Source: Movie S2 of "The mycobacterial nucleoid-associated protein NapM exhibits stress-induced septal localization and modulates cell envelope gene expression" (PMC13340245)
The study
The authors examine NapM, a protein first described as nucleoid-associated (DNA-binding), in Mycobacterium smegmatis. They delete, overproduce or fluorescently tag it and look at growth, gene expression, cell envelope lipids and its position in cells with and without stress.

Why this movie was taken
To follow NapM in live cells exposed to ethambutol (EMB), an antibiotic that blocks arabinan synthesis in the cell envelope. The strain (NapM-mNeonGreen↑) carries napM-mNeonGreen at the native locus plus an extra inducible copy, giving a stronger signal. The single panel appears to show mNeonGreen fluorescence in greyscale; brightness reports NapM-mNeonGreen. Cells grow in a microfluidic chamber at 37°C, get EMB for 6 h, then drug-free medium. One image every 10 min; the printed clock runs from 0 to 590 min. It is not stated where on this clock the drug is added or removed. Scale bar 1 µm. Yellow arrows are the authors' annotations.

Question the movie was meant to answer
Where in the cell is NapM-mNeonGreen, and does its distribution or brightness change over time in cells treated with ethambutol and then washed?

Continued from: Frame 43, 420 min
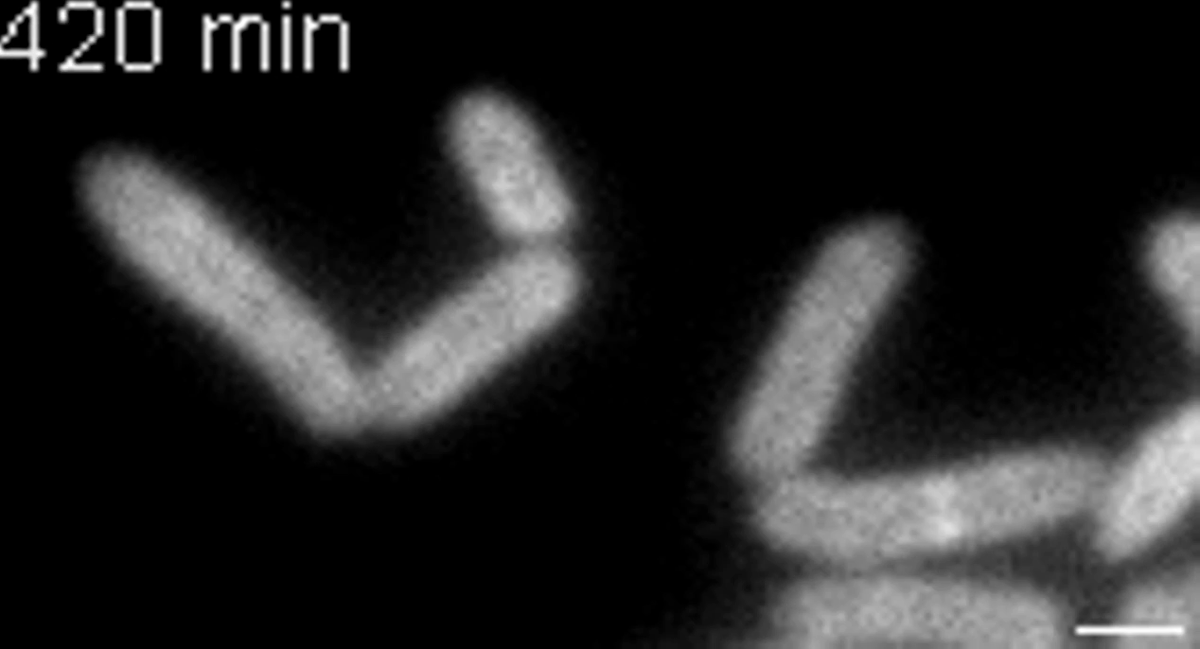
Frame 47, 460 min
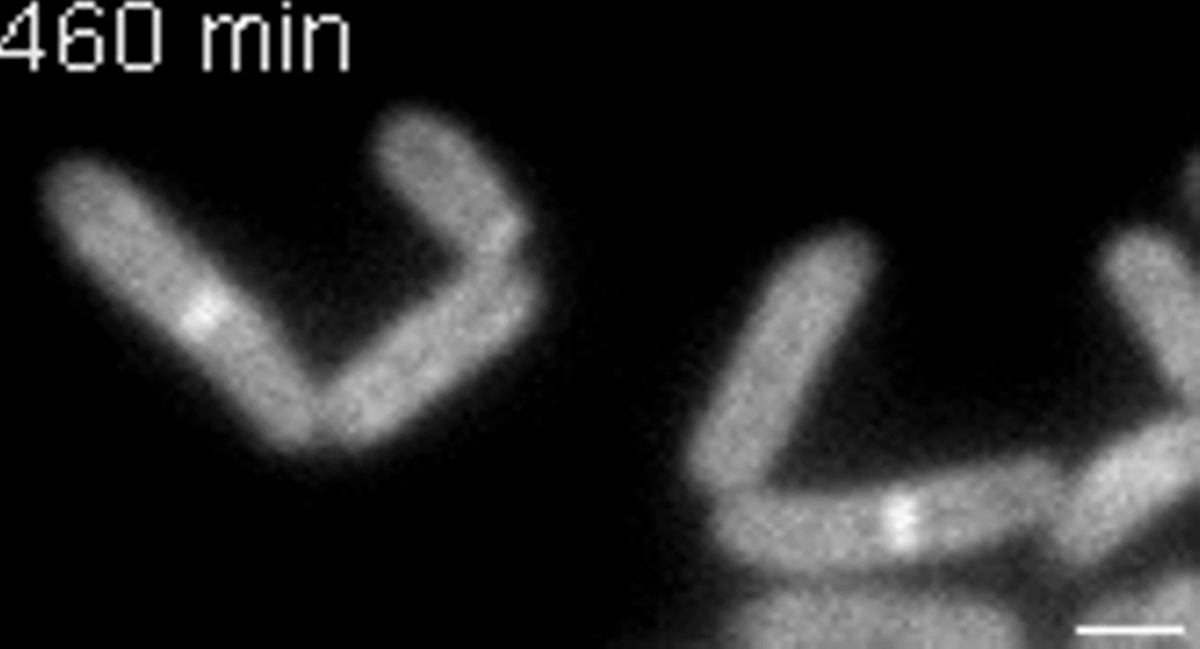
The cells are setting up another division while still barely elongating, and NapM concentrates at the likely septum in a second daughter of the first snapped pair. This daughter had stayed diffuse, but shows a faint mid-cell patch by 440 min that becomes a distinct focus by 460 min, with its length steady near 3.5 µm. Its sister began the same step about 90 min earlier, so division is not synchronized by a shared change in medium alone; in other work, mycobacterial sisters also differ in growth and timing.

In the second pair's lower daughter, NapM builds into a brighter band across the cell. The predicted snap has not happened, and no release is visible, so recruitment probably continues while the septum matures. This focus already outlasts the one in the previously divided daughter, suggesting slower septation, possibly under envelope stress.

The shortest new daughter appears about 0.2–0.3 µm longer, but it also pivots, so tilt could mimic growth. No washout has been marked, so this is not evidence of recovery from ethambutol.

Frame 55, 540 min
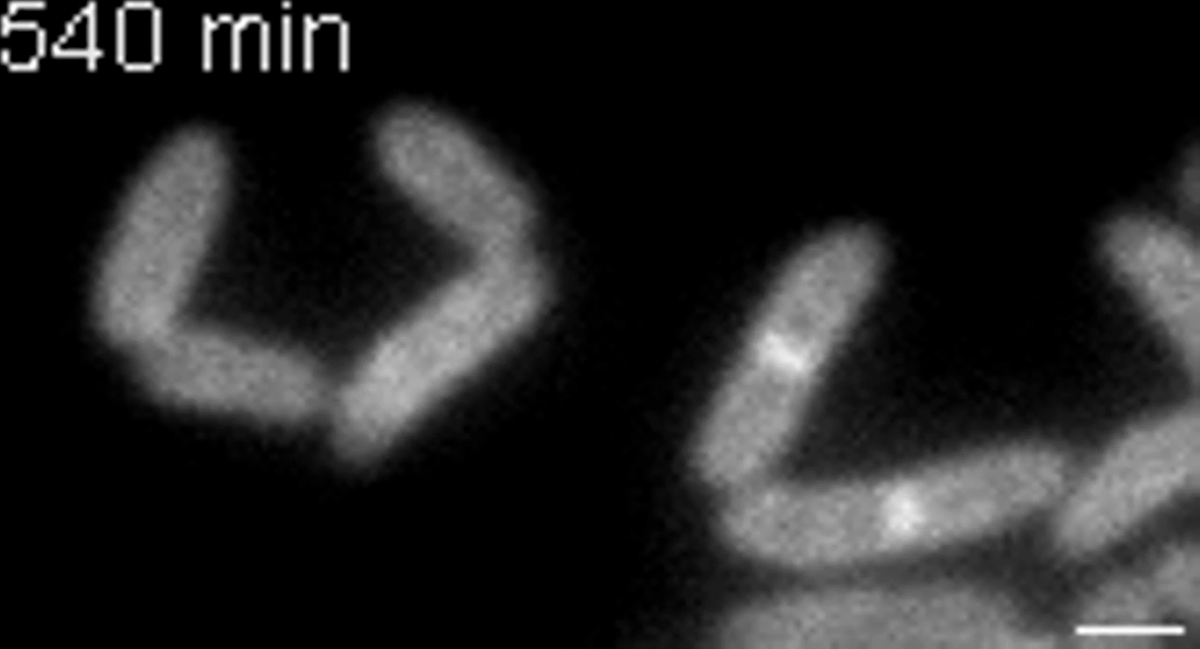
The cells have kept dividing under ethambutol, and the drug is now being removed: the "EMB washout" label appears at 510 min. With addition labelled at 30 min, the exposure on this clock is 8 h rather than 6 h. The slowing and widening after about 100 min and every septal focus up to this point therefore arose under drug, not on release.

In the first snapped pair, the second daughter's NapM focus weakens from 460 min, with roughly half of its excess lost, but it is still visible at 500 min, one image before the cell has snapped at 510 min. NapM may thus begin leaving before wall fracture, but the final loss and the fold fall within one 10-min gap. The septum was clearly prepared before washout, although changing flow could have helped trigger the snap.

In the second pair, the upright daughter gains a faint NapM band at 470 min that becomes strong by 500 min, probably its next septum. The lower daughter's band persists after about 140 min, somewhat dimmer but unsnapped, suggesting slow or stalled septation. Thirty minutes after washout, the longer cell of the right-hand V shows a slightly narrowed tip at its older pole, a possible first sign of polar regrowth, but the gain in length is within error.

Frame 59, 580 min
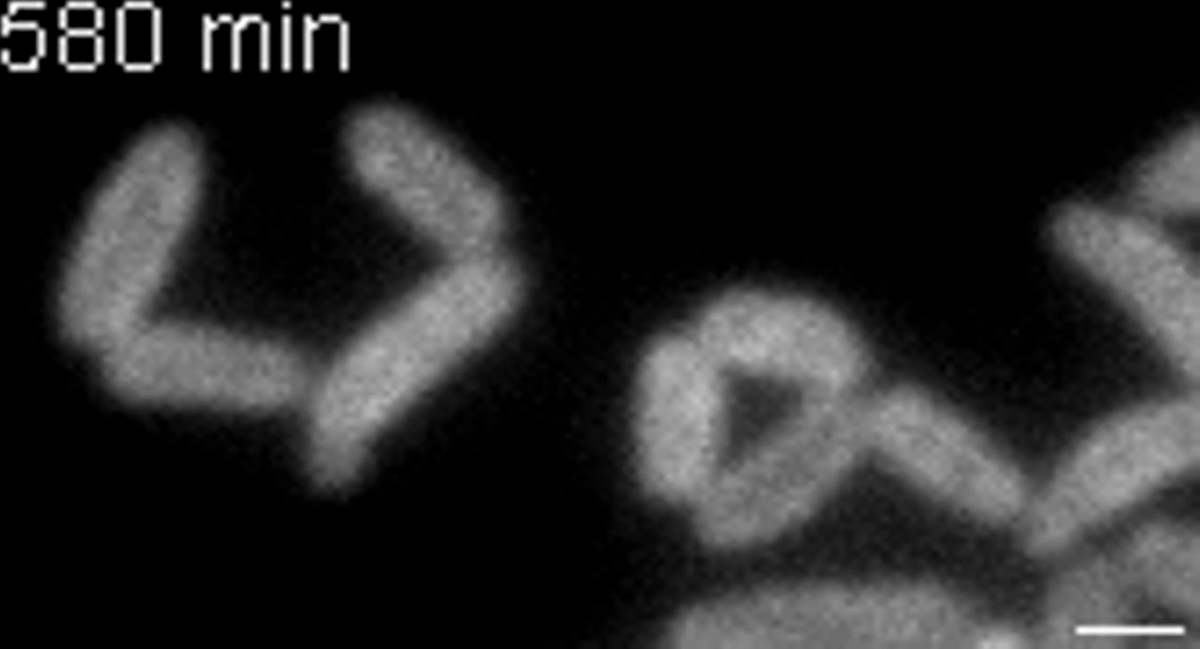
Both members of the second pair now complete division, and both lose their NapM bands as they separate. The bands are still strong at 550 min; by 560 min each cell has folded sharply at its band, making four cells, and none keeps a focus at its new end. NapM release and wall fracture fall within one 10-min gap, so their order cannot be resolved here. The lower daughter's septation was therefore slow, with its focus lasting about 150 min, rather than permanently stalled.

Snapping together despite starting 70 min apart suggests a shared trigger, probably one fracture straining the attached sister, or a wall change after washout; chance remains possible.

In the first pair, the longer cell of the right-hand V extends a narrow tip from its older pole, clear by 550 min and more obvious by 580 min. The tip is only about 0.6 µm across on a visibly wider body, close to the width of the rod before the drug acted, as expected if new wall is again laid down at the pole. A gain of about 0.2 µm suggests renewed polar growth as arabinan synthesis recovers, though tilt could contribute. NapM remains diffuse there, so this outgrowth shows no focus like those at septa.

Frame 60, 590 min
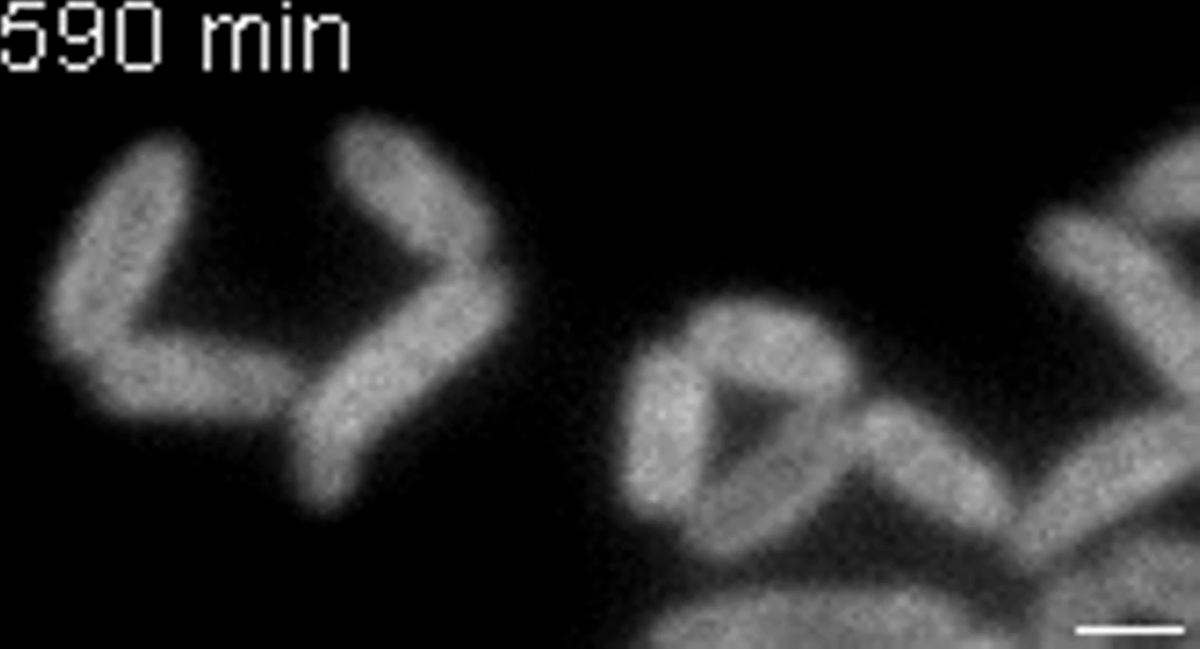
The eight daughters descended from the original cell end the movie intact and newly divided, with NapM-mNeonGreen diffuse in all of them. Over this last interval they mostly drift together, without a new septal focus or snap. The longer cell of the right-hand V keeps its narrow polar outgrowth, but any gain in 10 min is within error. Its persistence fits early polar regrowth 80 min after washout, without proving full recovery.

The lower cell of the second pair's triangle dims further relative to the two beside it. It keeps its outline, so tilting out of focus is likelier than lysis, although some NapM loss is possible.

Across the movie, NapM mainly changes position: it gathers at probable septa from 160 min, about 130 min after the drug label, and disperses around separation. The first division, already visible 20 min after the label, showed a gap instead of a focus. That difference could reflect drug-linked recruitment, but it is one division and there is no untreated cell here for comparison. The lack of foci after 560 min may only mean that all these cells have recently divided.

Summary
*M. smegmatis* elongates at its poles, builds a septum, then separates when the outer wall breaks, often snapping daughters into a V. The movie labels ethambutol addition at 30 min and washout at 510 min, an 8 h exposure rather than the stated 6 h. One cell first lengthened from about 7 to 10 µm and divided (0–90 min), with NapM-mNeonGreen diffuse and a gap, not a focus, at the division site. From about 100 min polar extension slowed and then nearly stopped, while the rods widened from about 0.6 to 0.85 µm by 220 min, as expected if the poles lacked arabinan.

Division continued. Both daughters snapped by 200 and 220 min after NapM gathered at mid-cell. Their four non-elongating products later built new foci or bands from 350, 400, 440 and 470 min, and divided by 420, 510 and, for the second pair, 560 min. The eight descendants ended intact, short and stout, with NapM mostly diffuse. One narrow polar outgrowth, clear from about 550 min, suggests growth resuming after washout.

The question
Partly answered. Position is clear: NapM-mNeonGreen is diffuse through most of the cell (0, 130, 320 min), concentrates at mid-cell sites that later divide (190, 370, 460, 550 min), and largely disperses around separation (200, 400, 560, 590 min). Brightness rose between about 90 and 160 min under drug, then fell modestly after 220 min. Ethambutol induces *napM* in *M. tuberculosis* (PMC6377630), but here thicker cells, the inducible copy, dilution, bleaching and focus cannot be separated from synthesis.

The movie does not show that ethambutol causes the recruitment. The only division without a focus showed its gap 20 min after the drug label, and there is no untreated control. In a companion movie of a strain also making extra DivIVA, one cell not yet given ethambutol shows a broad rise of NapM over its mid-cell DivIVA, so some enrichment at division sites may occur without the drug. Nor does the movie resolve nucleoid binding or recovery, since DNA is unlabelled and only 80 minutes follow washout.

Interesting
1. Cells divide repeatedly and grow wider without elongating. Corynebacterium under ethambutol likewise loses polar wall synthesis, rounds up and keeps making septa (PMC5296602). Septation may need less new arabinan than polar extension. I am confident of the pattern, not the mechanism. Fluorescent D-amino acids and a mycolate probe would show where wall is still made.

2. NapM clearly leaves before the fold in one cell (400 versus 420 min); in another the focus weakens from 460 min but is still visible at 500 min, just before the snap. Septum closure or chromosome clearance might release it. Confidence is low to moderate: other divisions were too fast to order, and a small bright patch at one new pole at 460 min suggests incomplete release or return. One-minute imaging with membrane, FtsZ and DNA markers, plus a DNA-binding mutant, would test this.

3. Focus lifetime varies from about 30 to 150 min, and the second pair snaps together 50 min after washout despite starting 70 min apart. Wall fracture may become easier after drug removal, or one snap may strain the attached sister. Confidence is low. Compare many attached and isolated cells, with continued drug, washout and mock medium changes.

